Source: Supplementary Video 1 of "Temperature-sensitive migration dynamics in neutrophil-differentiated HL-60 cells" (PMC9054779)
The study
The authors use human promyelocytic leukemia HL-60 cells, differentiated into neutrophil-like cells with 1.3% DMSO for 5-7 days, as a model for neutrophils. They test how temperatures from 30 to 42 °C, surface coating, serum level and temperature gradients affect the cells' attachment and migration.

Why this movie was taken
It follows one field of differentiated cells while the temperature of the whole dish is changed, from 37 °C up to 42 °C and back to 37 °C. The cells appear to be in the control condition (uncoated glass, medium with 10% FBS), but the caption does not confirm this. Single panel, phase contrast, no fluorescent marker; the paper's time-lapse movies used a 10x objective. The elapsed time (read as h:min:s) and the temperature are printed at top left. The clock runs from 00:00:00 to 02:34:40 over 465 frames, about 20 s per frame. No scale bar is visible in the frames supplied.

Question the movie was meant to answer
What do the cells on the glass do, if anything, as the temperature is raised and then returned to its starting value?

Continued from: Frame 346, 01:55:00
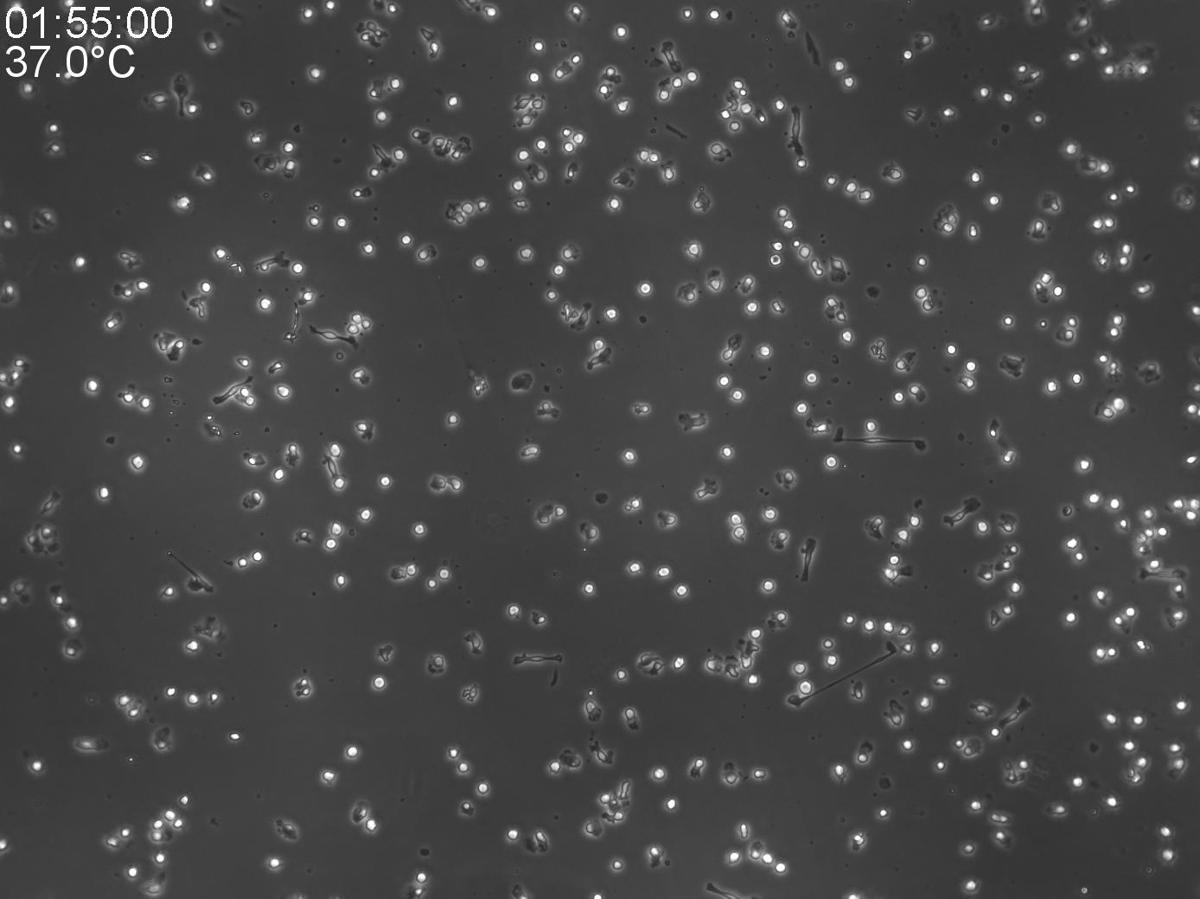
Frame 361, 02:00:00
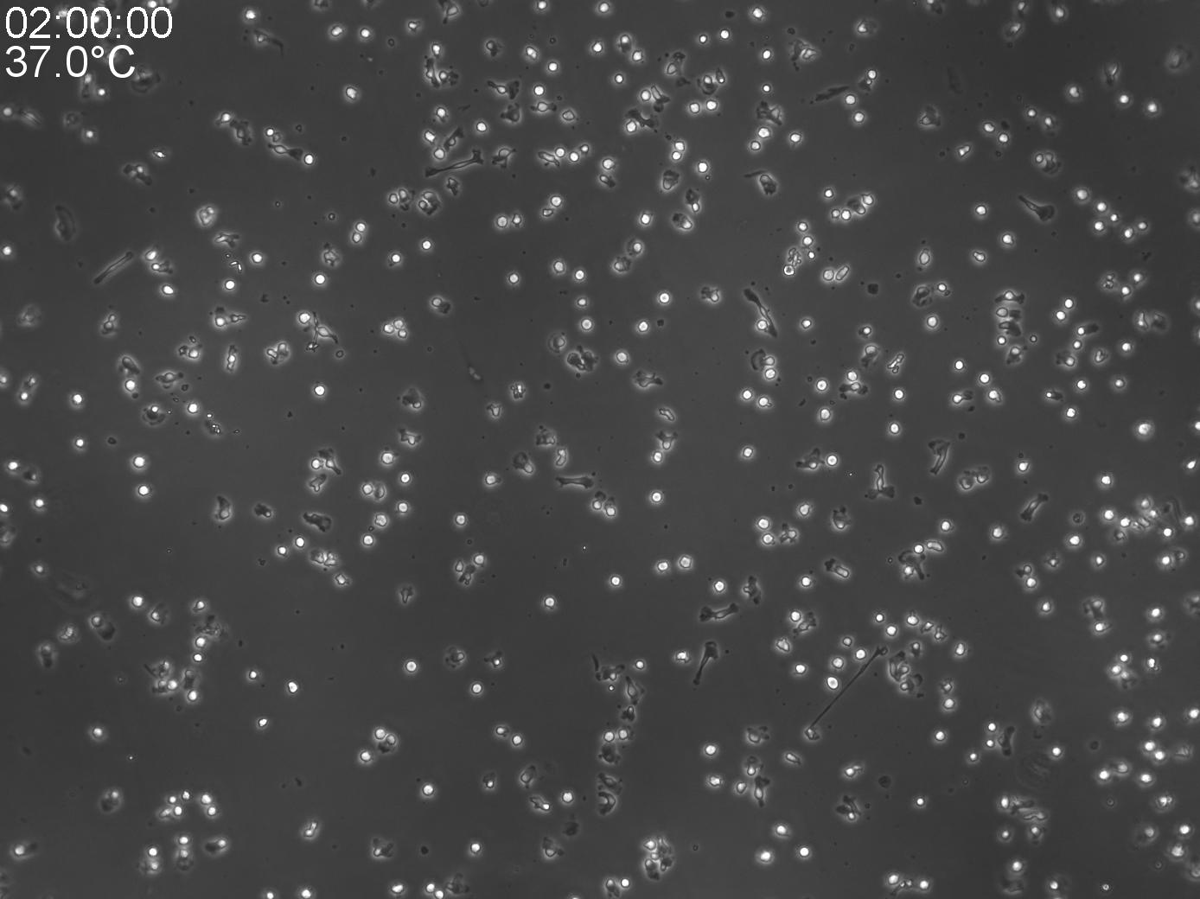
Within five minutes of the reading returning to 37.0 °C, the neutrophil-like cells begin to reverse the change: round, bright cells fall from about 330 late in the 43 °C period to about 290 at 02:00:00, and spread cells cover more of the glass again. Grip and protrusion therefore probably start to recover as soon as the dish cools, although round cells still outnumber spread ones. Focus softens around 01:56:00 and recovers, as could happen if the dish contracts on cooling, and the true cell temperature remains uncertain.

Right of centre, the dumbbell that formed at 43 °C pivots: one end stays in roughly the same area while the other sweeps around it until 01:59:20. By 02:00:00 the span has collapsed into a short, lobed body. Probably the moving end kept remaking its adhesions as it crawled, until grip failed and cortical contraction pulled the cell together. Similar release occurred before warming, so cooling need not be the cause.

The span in the lower right keeps nearly its full length, its lower end shifting more than its upper, so that hold has survived both heating and the return to 37 °C.

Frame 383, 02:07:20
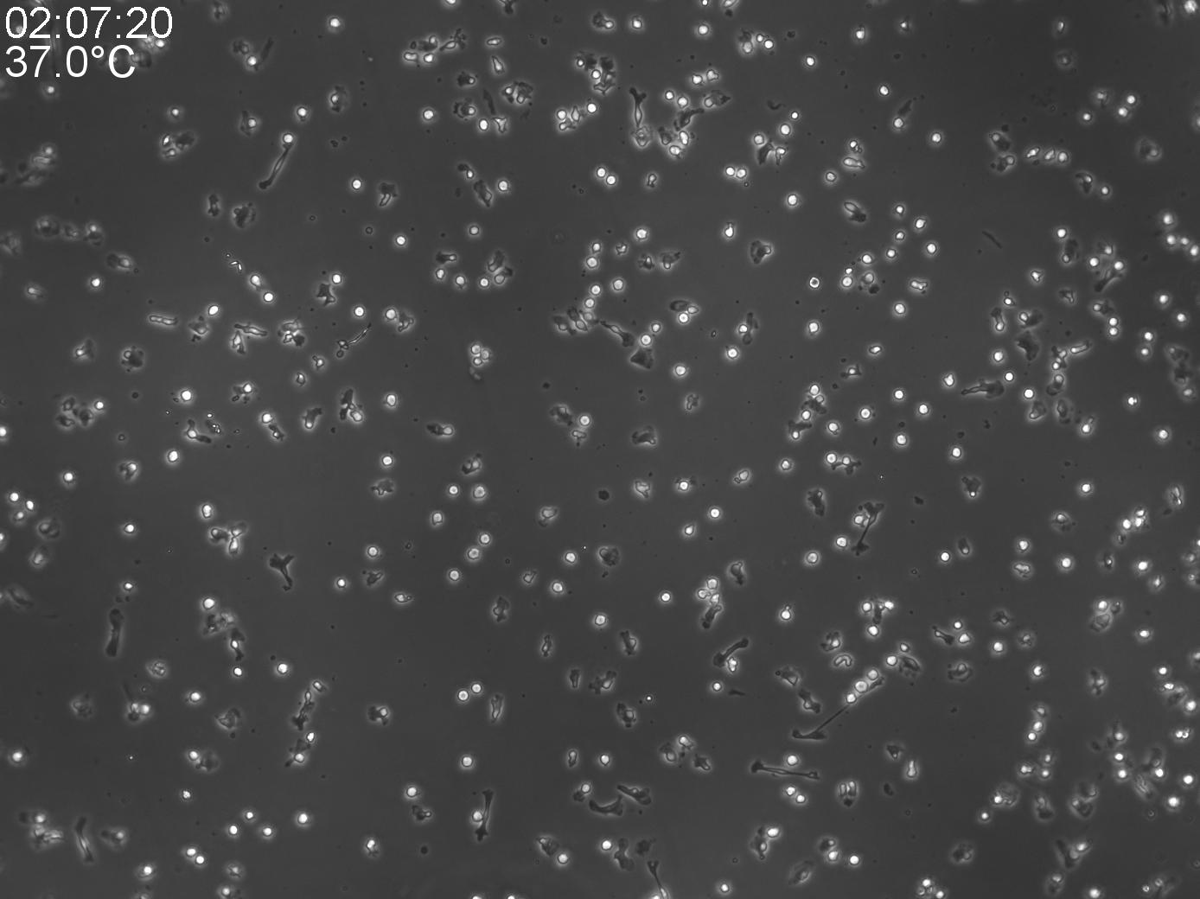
Twelve minutes after the reading returned to 37.0 °C, the neutrophil-like cells are still regaining their spread shape: round, bright cells are down to about 255 at 02:07:20, from about 290 at 02:00:00, and spread cells cover more area. Long dumbbells and a three-armed cell are more plentiful than at 02:00:00, as expected if adhesions again hold long enough for fronts to pull against them. Round cells are nevertheless more than twice as many as before heating, so recovery lags the reading.

Right of centre in the upper half, one cell stays drawn out until 02:02:20, and a compact body lies there by 02:03:40, probably after one end let go.

Isolated round cells drift together, and the ring-like cell moves the same way at less than half their pace. At 43 °C it had travelled with its neighbours, so it has probably regained some grip, with weak bonds breaking and reforming as flow drags it.

In the lower right a long span remains, but its lower end is now a broad lobe and round cells crowd alongside, so I cannot be sure it is the same cell.

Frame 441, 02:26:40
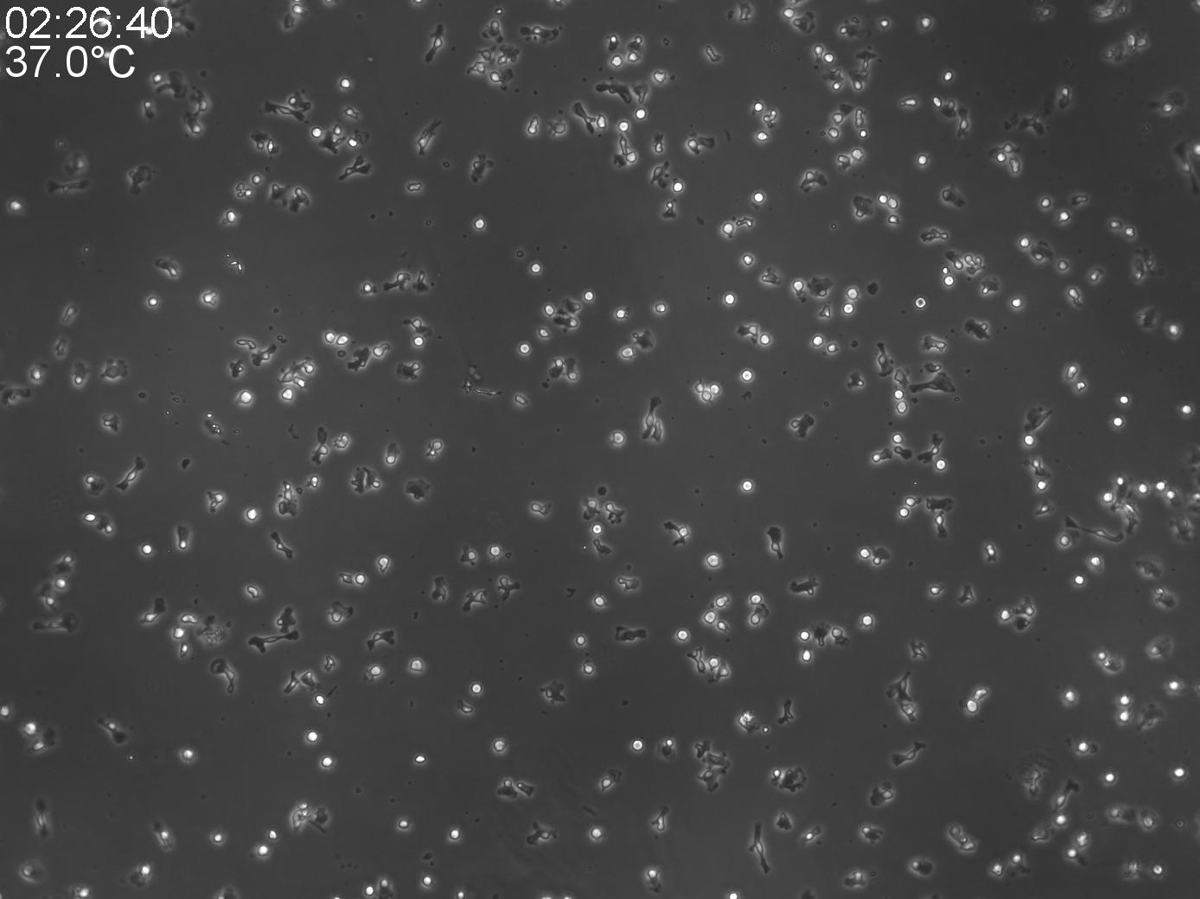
Half an hour after the reading returned to 37.0 °C, recovery has gone further but is not complete: round, bright cells have fallen from about 255 at 02:07:20 to about 200 at 02:26:40, and spread cells are again about as numerous as round ones.

Single cells show how this happens. Low in the field, left of centre, a smooth round cell holds nearly still until 02:08:00, pushes out a thin dark sheet by 02:08:20, is fully spread by 02:08:40 and is a dumbbell by 02:10:00, after which it crawls away. Once attachment is sufficient, actin-driven spreading thus takes less than a minute, so the slow population recovery probably reflects cells restarting at different times. Two other round cells in the left half do the same between about 02:10:00 and 02:11:20. Heated cells that had rounded are the probable source, though I did not follow these back through the heating.

Long spans come and go: one lies right of centre at 02:17:00, several stand in the lower left and right half at 02:23:20, and by 02:26:40 most attached cells are shorter, including two- and three-armed forms. The long-held lower-right span is gone, probably through release at one end.

The ring-like cell moves about seven cell widths past fixed debris at a nearly constant pace, a little over half that of its drifting neighbours and without spreading. Steady slip suggests bonds breaking and reforming under flow.

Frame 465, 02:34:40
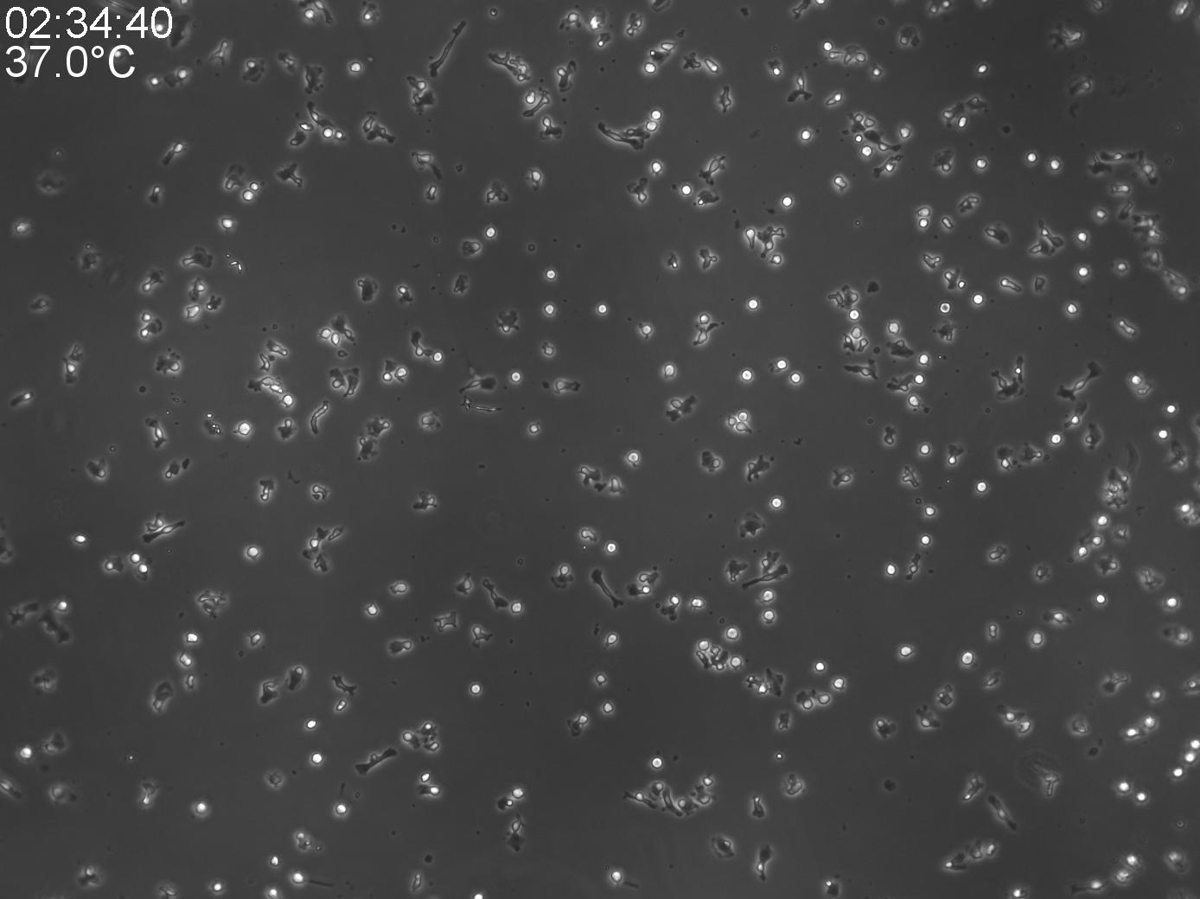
The neutrophil-like cells end the movie motile and only partly recovered: about 180 round, bright cells remain at 02:34:40, well below the 330 or so at 43 °C but still over half as many again as before heating, and the cells that crawl take slightly shorter steps than at the start. The shortage of long cells at 02:26:40 has reversed, with dumbbells in the upper left-centre, centre, lower left and right.

In the right half, one cell lengthens until 02:33:20 and is compact and multi-armed by 02:34:40. Lower down, another dumbbell shortens as its neighbour stretches into a new one. These opposite changes within 80 s suggest each cell's own balance of grip and contraction, not a shared signal. Near the right edge, cells crowd together by 02:29:20 and loosen by 02:30:40, so that contact was brief.

The ring-like cell slips about two cell widths, then nearly stalls after 02:33:20. The drift of its round neighbours also slackens and turns at this time, so the stall probably reflects weaker flow more than stronger bonds.

Overall, heating to an indicated 43 °C tripled the number of round cells while a minority stayed stretched, and about 40 minutes at 37 °C undid roughly two thirds of that increase. Lasting injury in some cells, or a slower recovery, could explain the rest.

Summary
A crawling neutrophil balances integrin grip, actin-driven protrusion at the front and myosin contraction that frees the rear. At 37 °C (00:00:00) most of these neutrophil-like cells are spread and polarised, crawling in scattered directions at about one cell width per minute. Some stretch into dumbbells or tethers and recoil when one end lets go. About 110 cells, roughly a third, are round and drift together, probably carried by flow. This pattern is largely retained up to about 39 °C.

The cells then shift gradually. Round cells number about 140 at 39.5 °C (00:33:40), 200 at 41 °C (01:08:00) and 240 at 42 °C (01:27:20). Heating continues to an indicated 43 °C, where rounding is steepest: about 330 by 01:53:00, roughly seven cells in ten, with spread cells covering little more than a third of their initial area. Spread cells keep their 37 °C pace to about 41.5 °C and take steps about a fifth shorter late at 43 °C. After the reading returns to 37 °C at 01:55:00, round cells fall to about 290 at 02:00:00, 255 at 02:07:20 and 180 at 02:34:40.

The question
On heating, many cells round up and probably loosen from the glass, and on return to 37 °C many spread again, though not all within 40 minutes. The movie answers most of this. The number of round cells rises as the area of spread cells shrinks, and both turn around on cooling, so arriving cells or time in the dish alone are unlikely explanations. Single cells agree: one drawn out at 01:40:00 is a sphere by 01:46:00, and a round one spreads within a minute at about 02:08:20. No one cell was followed through the whole cycle. The rise is gradual, so there is no sharp threshold, and temperature and duration of heating are not separated. Rounded cells stay in focus near the glass, so rounding shows lost spreading more surely than detachment. There is no constant-37 °C control, and the printed temperature jumps 6 °C within 20 s, so it is probably a set point.

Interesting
First, the response is uneven. At 01:55:00 a few cells keep very long spans among round neighbours. Cells may differ in integrin level, differentiation or heat tolerance. I am confident they coexist, but not of the cause. Track single cells through the ramp, then stain for CD11b and active β2 integrin.

Second, recovery starts within minutes but is slow and incomplete, although a single cell spreads in under a minute. Cells may therefore restart one by one, once adhesions or cortex are restored, and some may be lastingly injured. I am confident of the time course and unsure of the cause. Record temperature at the glass, hold some dishes at 42 or 43 °C for different times, and repeat with heat-shock-protein or myosin inhibitors.

Third, one ring-like round cell held its place at 41 to 41.5 °C while neighbours drifted past, moved with them at 42 to 43 °C even when the flow turned back, and lagged at about half their pace after cooling. That suggests grip lost and partly regained, but it is one cell in an uncontrolled flow, so confidence is low. Apply controlled flow with β2-integrin- or selectin-blocking antibodies, and image the contact by interference reflection microscopy.

